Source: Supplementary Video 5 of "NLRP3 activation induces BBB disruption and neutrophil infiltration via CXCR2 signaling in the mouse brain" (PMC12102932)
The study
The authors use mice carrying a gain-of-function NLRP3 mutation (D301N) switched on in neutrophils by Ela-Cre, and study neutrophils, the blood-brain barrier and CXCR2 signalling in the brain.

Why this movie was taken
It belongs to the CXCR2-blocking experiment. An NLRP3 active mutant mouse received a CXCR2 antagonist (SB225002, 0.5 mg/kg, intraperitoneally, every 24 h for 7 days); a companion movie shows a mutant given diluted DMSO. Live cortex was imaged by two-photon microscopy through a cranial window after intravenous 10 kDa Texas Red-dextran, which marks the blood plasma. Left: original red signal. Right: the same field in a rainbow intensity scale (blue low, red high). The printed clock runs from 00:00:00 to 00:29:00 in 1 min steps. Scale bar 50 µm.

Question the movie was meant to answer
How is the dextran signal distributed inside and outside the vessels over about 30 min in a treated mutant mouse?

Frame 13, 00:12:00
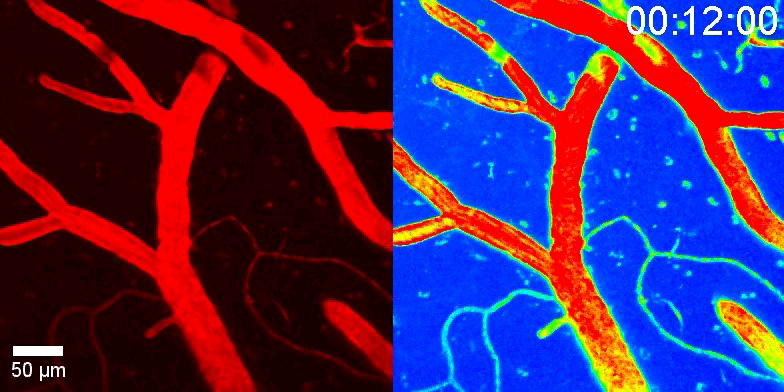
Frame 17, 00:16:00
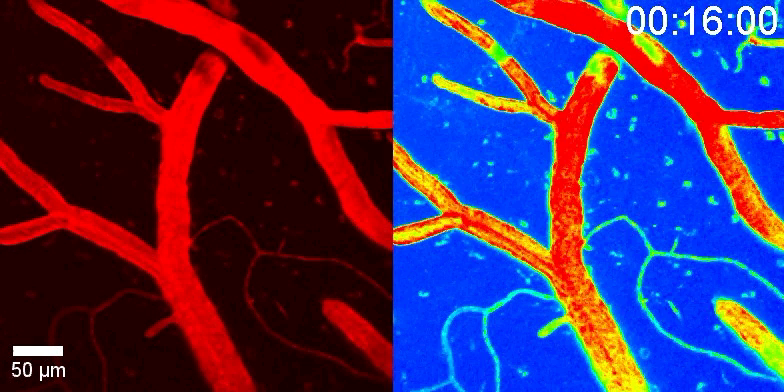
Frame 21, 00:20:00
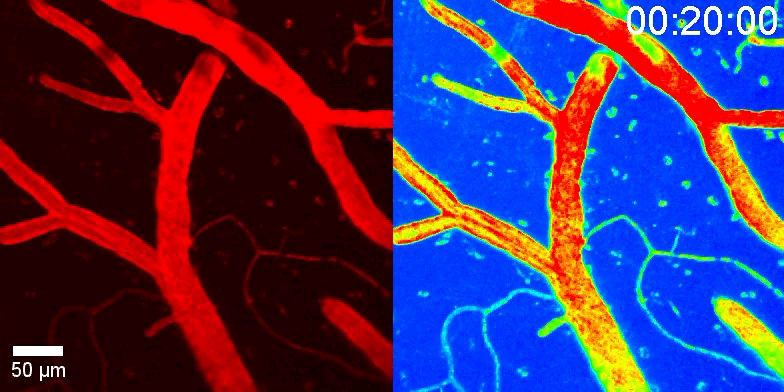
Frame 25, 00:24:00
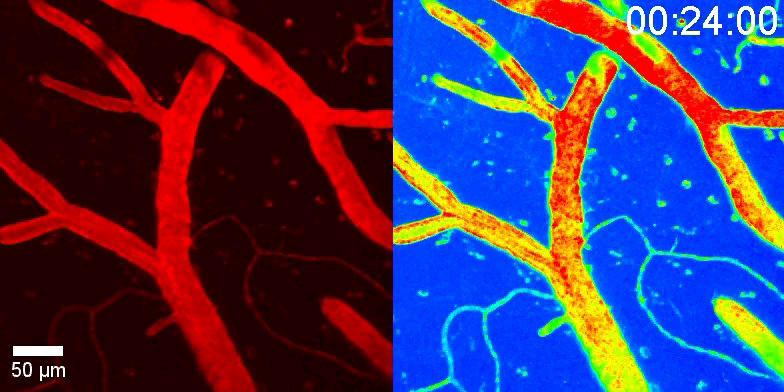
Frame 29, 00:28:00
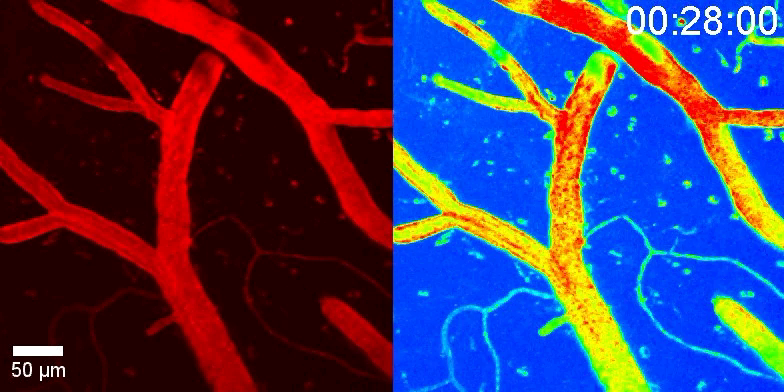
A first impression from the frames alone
Tissue spots gain signal while plasma loses it, and several look like small rings with a dark centre. Seen: the spots become more prominent mainly after about 00:12:00 while vessels and most capillaries dim. In the rainbow panel several look like small rings, not filled discs. Known: a capillary in cross-section should follow plasma downward, and perivascular or microglial scavengers can store macromolecules in vesicles around an unlabelled nucleus. Inference: these may be cell bodies loading escaped dextran, which would make scavenging cells a more sensitive leak reporter than diffuse haze. A ring could also be a vessel wall that has taken up tracer, or an autofluorescent cell drifting into focus.

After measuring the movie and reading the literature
Some tissue spots brighten while blood tracer fades
In one drug-treated mutant mouse, some cell-sized spots between brain-surface vessels slowly brighten while the dye in the blood fades; scavenger-type cells taking up escaped dye may explain it, but focus drift is not excluded and the reported rings are not reliably there.

The tests that would decide this case cannot be run here: there is no image before injection, no z-stack and no cell label. What follows is what one movie shows.

As dye clears from plasma, in-focus capillaries lose about half their brightness, and 44 of 45 line-like vessels fall. Meanwhile some compact bodies, cell-sized, between the pial vessels brighten. All 20 hand-listed spots end higher in both panels, and integrated signal rises in 22 of 23. These are not plasma seen end-on.

But those lists favour visible gainers. Among 53 spots chosen only from the first frames, 22 gain and 18 lose, with no median change; with a steady trend required, 11 of 45 gain and 9 lose. So a subset gains, mostly in the upper field (29 up, 9 down; lower field 4 up, 7 down). The start at 12 min appears only in the red panel. Rings are not confirmed: at most 2 of 23 spots show a faint enclosed dark centre in any period, and one body looks C-shaped, then filled.

Focus moved: capillary pieces vanish and appear, and the field slides with steps at frames 8 and 25. Spots narrow slightly in 19 of 23, and two jump near the second step, as a focus shift would predict. I put drift as main cause at about 35%.

Companion movies lean towards cells, but not cleanly. In MOESM9, presumed mutant with PBS, bodies grow from almost nothing, with 19 steady gainers and 1 loser of 71. In MOESM10, presumed LPS, granular clusters line vessels, yet contrast rises in only 2 of 5 boxes. In MOESM8, presumed control, 0 of 19 spots gain steadily, though 6 of 21 late-detected spots gain. MOESM11 is too hazy. Each is one animal at its own depth.

Uptake of escaped dextran by surface macrophages, microglia or pericytes is my leading inference, at about 50%. Whether spots report leak better than haze is untested.

The passages I read in the source do not mention spots. Fig. 5, Fig. 2 and Supplementary Fig. 1 show the fields and average leak, not spots. The nearest paper opened, PMC13134733, found leaked 70 kDa dextran inside mural cells and AIF1+ cells in Angpt2-knockout mice; PMC5423774 describes autofluorescent scavenging cells at the brain surface. What remains new is a live, unlabelled time course in one treated mutant mouse.

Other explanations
(1) Axial drift bringing a spot-rich superficial layer into the imaged volume, as main cause: about 35%. For: capillaries vanish and appear, y steps at frames 8 and 25, upper-field bias, narrowing in 19 of 23 spots and jumps in two at the second step, near-balanced gains and losses in first-frame spots. Against: the median rainbow slope is equal before and after frame 13, and the largest spot, (25,289), climbs over most time bins, 3374 to 8152. Not excludable without z-stacks.
(2) Intrinsically autofluorescent perivascular (Mato/FGP) cells without dextran: about 8%; needs drift to explain the rise. For: granular look in MOESM10 and PMC5423774.
(3) Capillaries in cross-section for the gaining spots: about 3%; lines fell in 44 of 45. Some losing spots probably are capillaries.
(4) Vessel wall uptake: about 2%; the ring shape was not found.
(5) Codec or colour scale: about 2% for the gain itself, seen in both panels, but probably the reason for the late onset and possibly the ring look.

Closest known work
Nearest, opened: PMC13134733: Angpt2-knockout mice; extravasated 70 kDa TMR-dextran in mural cells and AIF1+ perivascular microglia/macrophages, by immunostaining. Same: leaked dextran inside perivascular brain cells. Different: other mutant and tracer size, fixed tissue, identity shown. Left as new here: only an unlabelled live time course in one treated NLRP3-mutant mouse.
PMC5423774 (opened): zebrafish FGP/Mato-like cells and CD206+ cells on mouse cortical surface; scavenging, vesicle-filled, autofluorescent. No leak kinetics in passages read.
PMC6925219 (opened): two-photon 10 kDa dextran leak after LPS, as mean parenchymal fluorescence; no dextran-loaded cells in passages read.
PMC11473146 (opened): 10 kDa leak and retinal perivascular macrophages; no uptake in passages read.
PMC11217787, PMC6117335 (opened): leak imaging; no uptake passage matched.
PMC11178572 (abstract only): mannosylated dextran targets CD206; a lead only.

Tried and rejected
Capillary cross-sections as source of gaining spots: rejected by opposite time course. Rings: not found, with a limited control: one of three synthetic rings scored 0.27 and a MOESM9 candidate 0.17-0.26. Onset at 12 min: not in rainbow panel. Spot width as a test against drift: it came out slightly for drift (19 of 23 narrow) and is in any case weak, since two-photon defocus dims without much broadening. LPS cluster boxes: mixed, 2 of 5 rise. Group comparison of spot numbers: dropped, one animal per movie with different depth, haze and display. MOESM9 late counts include haze texture and are not cell counts.

